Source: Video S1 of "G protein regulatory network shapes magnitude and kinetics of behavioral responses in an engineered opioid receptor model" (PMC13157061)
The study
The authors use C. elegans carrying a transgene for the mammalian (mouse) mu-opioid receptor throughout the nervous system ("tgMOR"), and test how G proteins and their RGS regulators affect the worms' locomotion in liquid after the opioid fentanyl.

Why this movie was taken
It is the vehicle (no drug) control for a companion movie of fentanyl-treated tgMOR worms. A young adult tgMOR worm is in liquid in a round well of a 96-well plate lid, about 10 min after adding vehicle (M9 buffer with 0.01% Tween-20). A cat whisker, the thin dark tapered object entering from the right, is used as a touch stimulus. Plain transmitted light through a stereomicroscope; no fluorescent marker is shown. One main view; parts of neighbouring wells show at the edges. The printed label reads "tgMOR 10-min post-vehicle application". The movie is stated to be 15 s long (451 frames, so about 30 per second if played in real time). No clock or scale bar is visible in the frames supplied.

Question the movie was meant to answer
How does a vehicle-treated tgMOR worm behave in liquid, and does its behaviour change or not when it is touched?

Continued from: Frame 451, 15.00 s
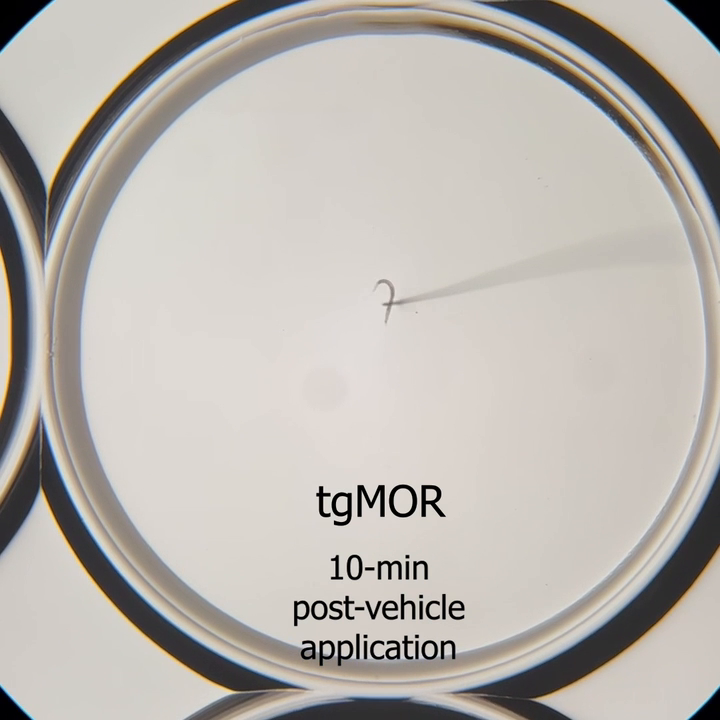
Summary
C. elegans swims by exciting muscles on one side while relaxing the other, so bends alternate and travel along the body. This vehicle-treated worm was bending before any contact (0.47 s), first clearly reversed its bend by 1.50 s, and was still bending at 15.00 s. Clear alternating cycles took about 0.8 to 1.2 s. One and the same end, probably the head, led the bends before, between and after contacts, and each bend reached the rear about a quarter second later, so the worm swam forward and did not reverse. It made two deep one-sided bends without contact, near 3.60 s, when the head turned toward the whisker, and at 10.10–10.53 s. At several moments (about 0–0.5, 4.6–4.8, 8.6–9.3, 11.8–12.0 and 14.0–14.6 s) its visible length fell by a quarter to a half, so some strokes were out of the plane and look falsely straight or weak. The whisker met or overlapped the body at about 0.67–1.77 (on and off), 4.77–5.30, 7.63–8.23, 10.90–11.17, 14.07–14.53 and 14.97–15.00 s. Measured against the well, which itself shifts in view, the worm ended about 0.6 body length from its start. Motor transmission is probably largely unbraked, as expected if the receptor lacks its ligand, but this movie does not measure G protein signalling.

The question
The movie answers partly. It shows clearly that this worm swims actively without stimulation (2.00–2.97, 5.40–7.60 and 12.00–13.90 s), and that touch neither arrests it lastingly nor is needed to keep it moving. It does not settle whether touch briefly increases swimming. Full strokes followed the second and fourth contacts within about 0.2 s, when the body had been nearly straight, which fits a touch-evoked stroke. But the straight postures began before contact, other strokes arose untouched, and bending speed in the second after contact was not consistently higher than before it. The larger shifts away from the whisker (1.1–1.8 and 10.9–11.2 s) happened during contact, so pushing could explain them. This is one worm. In the companion fentanyl movie the worm largely keeps one S posture with only slight movement near one end, even when touched, so the active swimming here is not merely whisker or liquid movement.

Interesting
1. The worm coiled into a loop at 3.60 s and turned deeply again at 10.10–10.53 s. These may be self-generated, omega-like reorientations; untouched vehicle-treated tgMOR worms in a companion movie also coil and make deep hooks. The postures are clear; their cause here is uncertain, since earlier touches or stirred liquid could contribute. Compare turn rates in tgMOR and wild-type worms with no whisker, a nearby whisker and real contact.

2. The head sometimes hooked twice to the same side about half a second apart with no opposite C between (6.3–6.9, 8.7–9.3 and 11.4–11.9 s), usually with the visible body shortened. The worm may be rolling or adding left-right head bends, as described in some wild-type swimmers (PMC12593005), with moderate confidence for the out-of-plane reading. The pair at 6.3–6.9 s kept its full length, so it may be a true skipped stroke. Film from two angles, or follow the vulva to see rolls.

3. Vigorous strokes gave little net travel. Frequent turning, out-of-plane strokes, whisker drag or uneven wave propagation could explain this; low net travel is fairly certain, its cause is not. Track head, tail and midline relative to the well in many untouched tgMOR and wild-type worms.

